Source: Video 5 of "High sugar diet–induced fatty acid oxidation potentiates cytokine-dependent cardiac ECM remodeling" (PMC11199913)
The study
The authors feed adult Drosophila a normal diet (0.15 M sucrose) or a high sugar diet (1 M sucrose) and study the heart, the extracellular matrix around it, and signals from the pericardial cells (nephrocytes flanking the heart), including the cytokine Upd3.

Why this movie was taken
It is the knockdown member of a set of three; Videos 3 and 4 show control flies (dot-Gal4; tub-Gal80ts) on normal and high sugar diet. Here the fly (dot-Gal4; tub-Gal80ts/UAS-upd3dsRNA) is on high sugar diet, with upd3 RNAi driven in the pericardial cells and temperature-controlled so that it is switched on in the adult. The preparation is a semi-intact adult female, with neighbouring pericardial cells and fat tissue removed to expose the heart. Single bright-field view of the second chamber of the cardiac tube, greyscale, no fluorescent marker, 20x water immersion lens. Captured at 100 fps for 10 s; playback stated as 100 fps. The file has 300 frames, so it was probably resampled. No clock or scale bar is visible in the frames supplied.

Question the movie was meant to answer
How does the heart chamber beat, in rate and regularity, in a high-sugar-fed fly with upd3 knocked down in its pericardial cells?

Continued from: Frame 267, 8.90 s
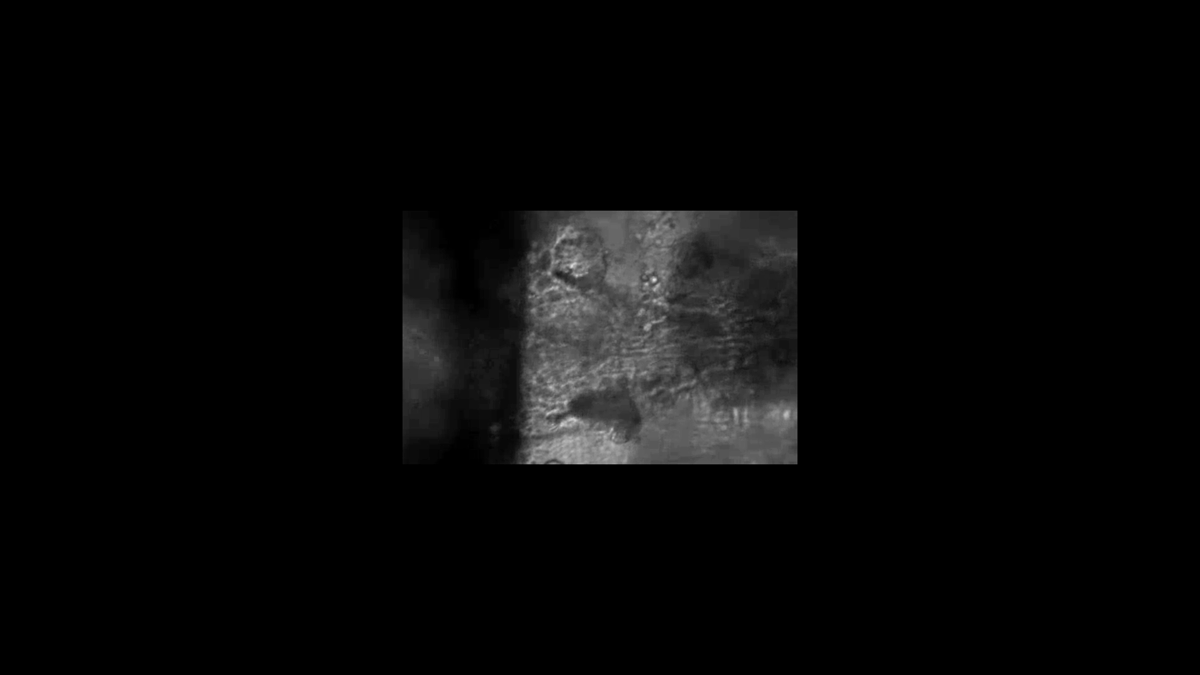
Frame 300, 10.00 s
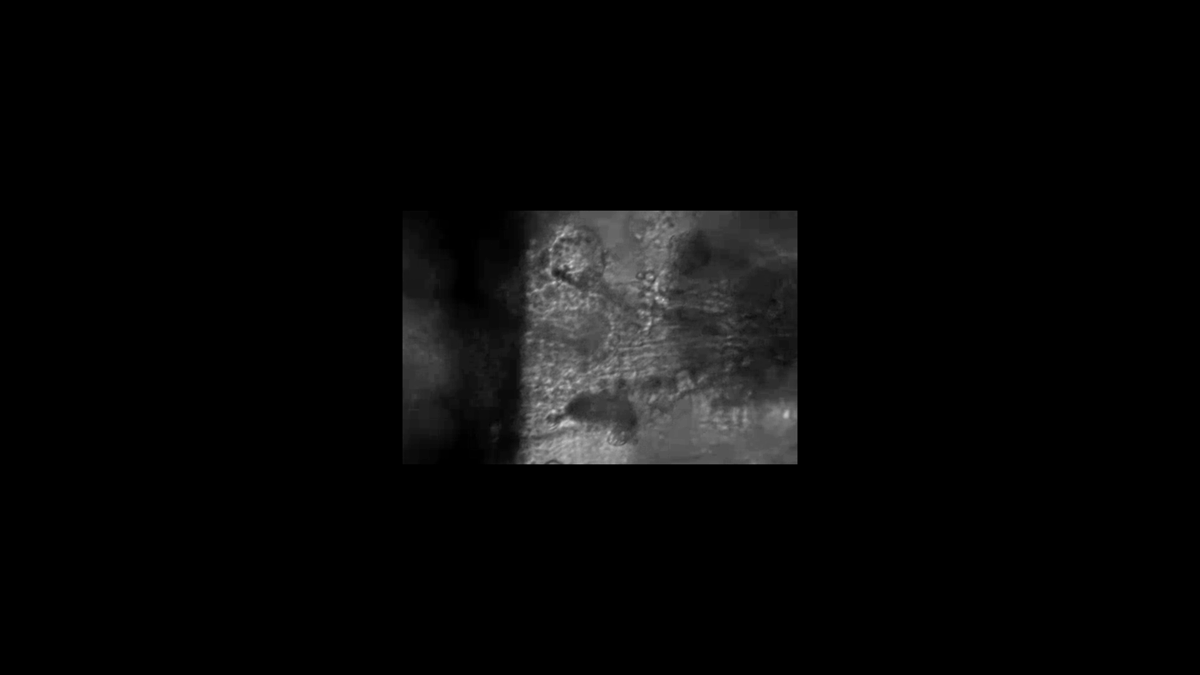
The cardiomyocytes complete one more beat and end the movie in diastole, with the pacemaker still a little slower than in the middle of the record. The chamber rests until about 9.30 s and is contracted by 9.43 s, with fibres slanted and the dark flanking tissue tilted. Release is under way at 9.57 s, half done by 9.60 s and about four fifths done by 9.67 s, then slows. The smooth central area regains its rounded outline by about 9.83 s and holds to 10.00 s, with no new contraction.

The quick release fits calcium falling and cross-bridges detaching; the slower tail is probably late calcium clearance plus viscoelastic recoil of wall and matrix.

The interval before this contraction, which comes near 9.39 s, is about 0.69 s, shorter than the 0.72 s before it but still longer than the 0.61 to 0.63 s near 6 s. The small slowing has therefore not clearly gone. The chamber beats near 1.5 times per second, with one premature beat near 2.76 s as the only large deviation. Whether upd3 knockdown preserves this rhythm on high sugar requires comparison with control flies on both diets, and more flies.

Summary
The fly heart is a myogenic tube: pacemaker depolarisation admits calcium, circular myofibrils squeeze the chamber, then calcium clearance and recoil of the wall and its attachments reopen it. This chamber finished a relaxation by about 0.1 s and then contracted 15 times, with the fast inward pull near 0.43, 1.05, 1.74, 2.40, 2.76, 3.49, 4.14, 4.77, 5.40, 6.01, 6.65, 7.31, 7.98, 8.70 and 9.39 s. Each beat pulled tissue on both flanks inward, slanted the longitudinal fibres and tilted the dark flanking tissue. From onset to four fifths release took about 0.3 s; a slower settling tail and rest followed. The pull on the flanking granular cell stayed nearly constant throughout, and the resting form returned through 10.00 s. Calcium, the matrix and the knockdown are not visible here, and chamber diameter is not measured.

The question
The chamber beats about 1.6 times per second (mean interval 0.64 s; 0.66 s without the early beat). Thirteen of the 14 intervals lie between about 0.61 and 0.73 s; the exception, about 0.36 s, ends in the premature beat at 2.76 s. There is no prolonged pause or sustained arrhythmia.

The companion movies, timed the same way, give a scale. The genotype control on normal diet (Video 3) beats 1.8 times per second with all intervals between 0.51 and 0.57 s. The control on high sugar (Video 4) beats about as fast but has three intervals of 0.26 to 0.32 s, and one drawn-out contraction near 6.4 to 6.7 s that re-tightens before it lets go. The standard deviation of intervals divided by their median, a measure used as an arrhythmia index, is about 0.03 in Video 3, 0.23 in Video 4 and 0.14 here. In other work, 1 M sucrose raised this index without changing heart period at three weeks (PMC3542070). The knockdown fly therefore looks more regular than the high-sugar control but less regular than the normal-diet control, and slower than both. That fits upd3 knockdown partly preserving rhythm, but with one fly per condition, 10 s each, and one early beat supplying most of the variation, it cannot prove it.

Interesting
1. The premature beat starts when release is about four fifths complete, yet draws the flank as far as any other beat; the next interval is about 0.73 s, without a full compensatory pause. In the high-sugar control, the first two early beats are likewise followed by near-ordinary intervals. An early discharge may reset the pacemaker in both flies; afterdepolarisation or an impulse from elsewhere in the heart are alternatives. The wall moves within about one frame along the visible stretch in ordinary and early beats alike, so the site of origin is not resolved. Faster calcium imaging along the whole heart would test it.

2. Intervals shorten from about 0.73 s after that beat to 0.61 s near 6 s, then lengthen to about 0.70 s, while the contracted phase stays near 0.2 s. The change is therefore in diastole. It could be slow pacemaker modulation or chance; minutes-long recordings, with and without neural input, would help.

3. Tissue moves inward quickly but returns with a long tail, which could reflect calcium clearance or a viscoelastic matrix. Alary muscles may also contribute, since pupal hearts lacking them fail to open the lumen while keeping their rhythm (PMC10744189). The asymmetry is clear, its source unknown. Calcium imaging with wall tracking, then collagen, SERCA or alary-muscle perturbation, could separate them.

